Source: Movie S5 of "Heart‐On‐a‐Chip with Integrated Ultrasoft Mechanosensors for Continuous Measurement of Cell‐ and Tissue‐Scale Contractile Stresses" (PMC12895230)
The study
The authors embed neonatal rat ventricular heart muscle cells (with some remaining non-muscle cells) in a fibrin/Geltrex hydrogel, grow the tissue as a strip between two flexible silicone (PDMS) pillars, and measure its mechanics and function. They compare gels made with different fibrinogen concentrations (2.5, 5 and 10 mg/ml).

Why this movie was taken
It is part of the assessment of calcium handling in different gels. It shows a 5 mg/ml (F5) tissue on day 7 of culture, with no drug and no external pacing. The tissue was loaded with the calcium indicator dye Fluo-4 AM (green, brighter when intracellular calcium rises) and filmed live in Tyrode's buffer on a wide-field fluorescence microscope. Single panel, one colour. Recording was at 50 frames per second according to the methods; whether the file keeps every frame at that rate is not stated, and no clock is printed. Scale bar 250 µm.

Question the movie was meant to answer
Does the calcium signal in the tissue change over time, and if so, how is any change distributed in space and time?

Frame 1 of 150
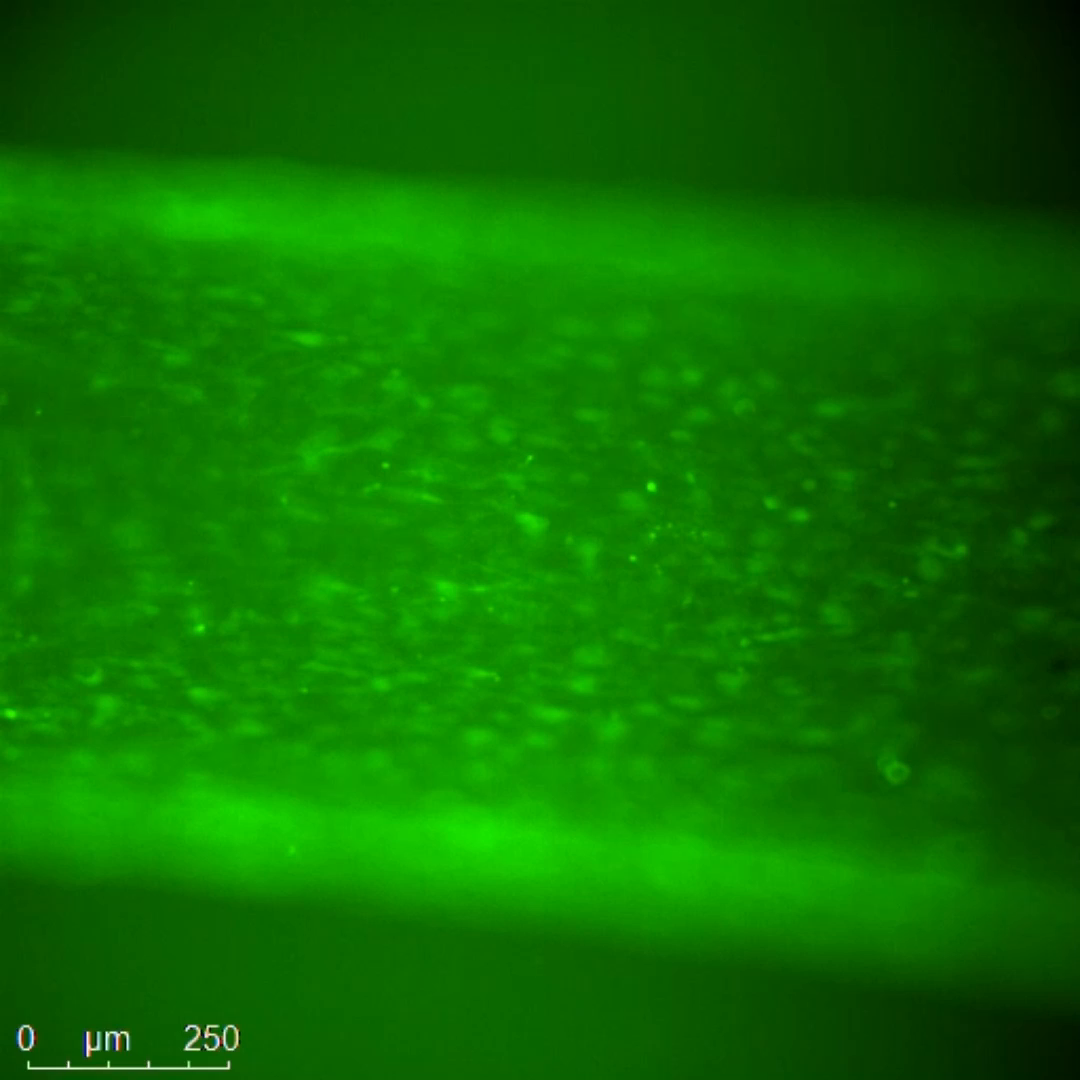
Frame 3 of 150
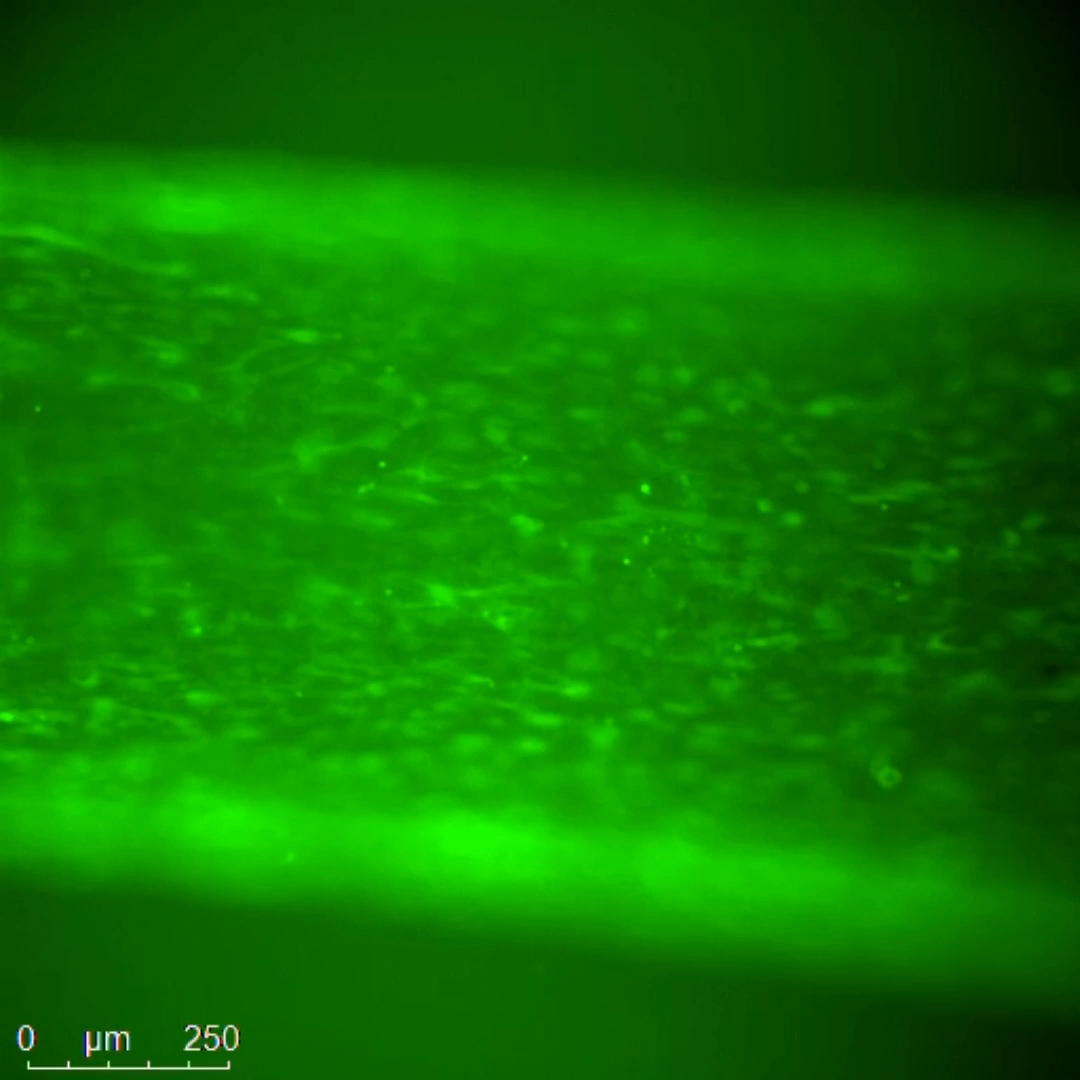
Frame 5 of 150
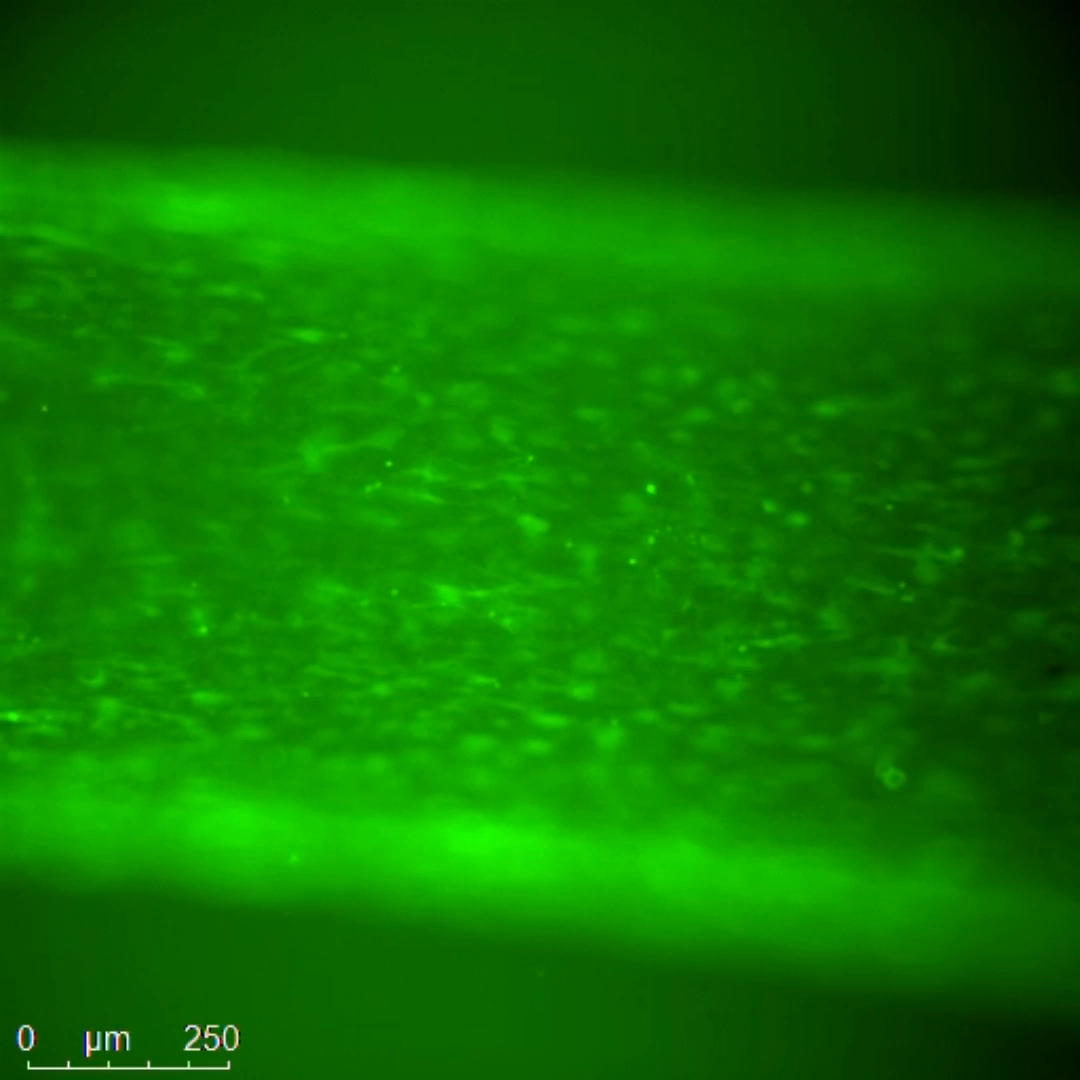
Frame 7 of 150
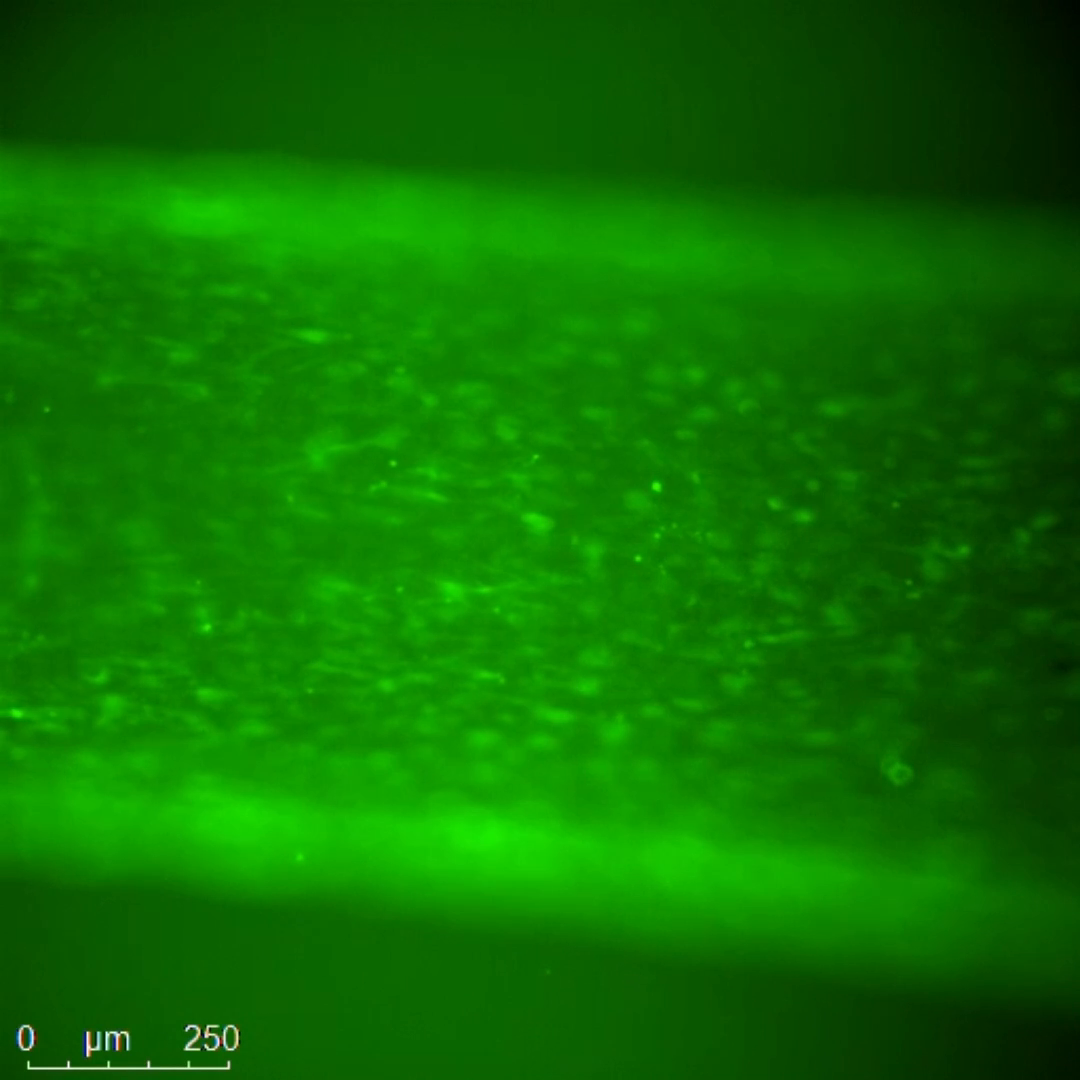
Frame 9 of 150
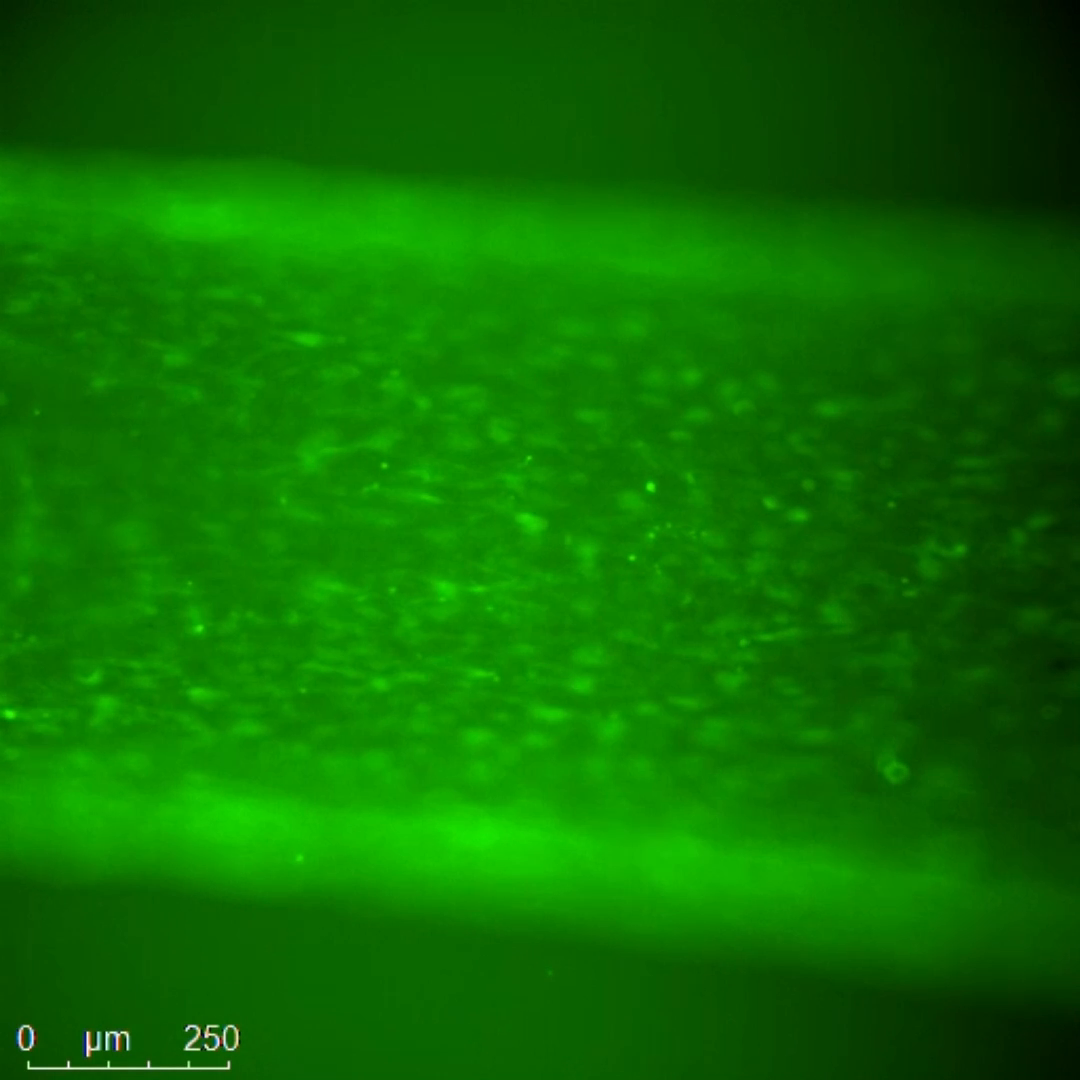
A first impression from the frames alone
The strip widens far more than its local shortening should require. The notes measure about 0.6% shortening and about 2% widening at each beat. Nearly incompressible tissue that thickened equally in both transverse directions would widen by only about 0.3%. If both measurements are right, the strip must thin in depth as it contracts, so it flattens like a ribbon, or it rolls about its long axis and shows a wider face. The inward shift of cells near one margin only (frame 9) fits some roll or asymmetric bending. Brightening of the blurred margins could bias the measured edge outward. That cannot be the whole cause, because the width holds in frame 5 and is still raised in frame 150 while Fluo-4 is falling. Flattening or roll would matter here because force and stress estimates from a pillar assay usually assume a simple cross-section.

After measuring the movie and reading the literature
Heart strip widens more than its shortening explains
In all 19 beats filmed, this lab-grown heart-muscle strip stretched about 1.9% sideways while shortening only about 0.65%, so if it keeps its volume it must also thin or unfold in depth, which was not imaged.

Depth was not filmed, so whether the strip thins is untested. What follows separates what is seen from what is inferred.

A contracting muscle that keeps its volume must bulge. A strip shortening by 0.65% should widen by about 0.3% if it thickens equally in width and depth. The first reader saw about 2% and asked whether blurred, brightening edges were to blame.

They are not. In-focus tissue inside the strip stretched sideways by 1.86-2.01% and shortened by 0.60-0.67% in 19 of 19 beats. Rest-against-rest comparison gave about zero, and a synthetic warp with added brightness showed the tracker would have returned 0.33% had that been true. Long transverse pairs grew by a median 1.79%, so the proposed refutation fails. At equal brightness the edge was wider on the falling side in 22 of 22 frame pairs.

The excess repeats strongly in one other film, the dye-free F5 tissue: about 1.1% shortening, 2.9% interior widening, and edges wider at 11 of 11 positions. It is weak in F2.5, where the shaft is close to the ordinary ratio, and weak and noisy in F10. Two films could not be tested. With one tissue per gel, and F5 possibly filmed twice, this is a statement about the F5 tissue or tissues filmed.

Why? With constant volume, the filmed layer should thin by about 1.2%. Rigid roll fits poorly because the margins move apart, though unequal edge shifts leave room for some roll. Magnification would be equal in all directions. Edge straightening was not seen in S2 or S3. The stretch is uneven, +3.9% above the midline and -0.45% near the lower margin, which uniform flattening does not predict. Opening of a cupped or seamed cross-section could; a seam is visible in S3 but its opening was not measured. Contrast changes near the margins are mixed and decide little. In the brightfield films widening is greatest near the pillar, so end geometry contributes.

In the parts read, the paper does not report strip widening. It assumes width-depth symmetry for its sensors, then finds them partly flat, and Fig 7F shows sensor area rising in 4 of 4 plotted beats without direction. The strip points the same way. The nearest opened method paper, PMC10965069, measures such strain but gave no width-to-shortening ratio in the passages read.

Verdict: a real, repeatable deformation; cross-section change is likely but unproven, and its effect on force per area is small. Side-on or OCT imaging would settle it.

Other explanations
1) Brightening moves the blurred edge: about 2% as main cause. Interior tracking, 22 of 22 brightness-matched pairs and S3 oppose it; it may add to the edge gain of 1.37.
2) Rigid roll about the long axis: about 7%. Margins move apart rather than together, and contrast rises on both sides. For it: the shift of the two edges is unequal (11.5 against 5.0 px) and there is a 2 px common shift, so some roll may be superimposed.
3) Magnification change from axial motion: about 3%. It would be isotropic, and about 1% would need roughly 200 µm of focus travel for a 10x-class lens (inference); central sharpness is unchanged.
4) Straightening of concave free edges: about 5%. Tested in S2 and S3; fitted curvature rose or stayed the same on contraction (where S3's labels are swapped: its frame 1 is contracted). Not tested in S5.
5) End geometry: a likely contributor, not exclusive. In S2 and S3 widening is greatest near the pillar and falls along the shaft; in S5 it increases toward the wider right side.
6) Bending of the filmed surface without mean thinning: about 10%. Not excluded; the widened outer outline argues against it alone.

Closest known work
Nearest opened: PMC12895230 (source), with sensor area increasing at each beat and static flatness in z; it does not give strip width against shortening, or dynamic thinning.
PMC10965069 MicroBundleCompute (opened, passages only): 2D strain tracking in pillar-held beating microbundles with a nearly incompressible model; passages read give no width-to-shortening ratio.
PMC13492994 (opened, passages only): metrics for microbundles including width and edge curvature; no such ratio in the passages read.
PMC5343287 (opened, but only reference-list passages returned; abstract opening seen): OCT cross-sections of beating cardiac cell sheets; sheets, not strips.
PMC4974924 (not opened, abstract only): constant-volume bulging and shape change in skeletal muscle.
Left as new: the measured three-to-one transverse-to-axial ratio and its central concentration in this F5 tissue. Eight searches; a limited search. The general principle of non-isotropic bulging is known.

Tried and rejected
Steepest-gradient edges jumped between features and were dropped (width changes -4.7 to +5.8%). Edge straightening failed in S2 and S3. Fibrin dose trend rejected: ratios about 0.5-0.7 (F2.5), 2.6-3.7 (F5), 1.1 (F10), not monotonic, one tissue each. Local axial strain in S3 slices is noisy (0.1 to 2.2%, wrong sign in 2 of 11 slices next to the pillar), so its ratio is approximate. S6 transverse +0.5 to +0.6% with axial swinging both ways, uninterpretable; S7 no beats. Near-margin contrast is mixed. The lower-margin reversal of displacement is clear in the middle and right thirds but not the left third. The first reader's worry about force estimates is weak: a 1-2% width change hardly alters area; it bears on the width-depth symmetry assumption.

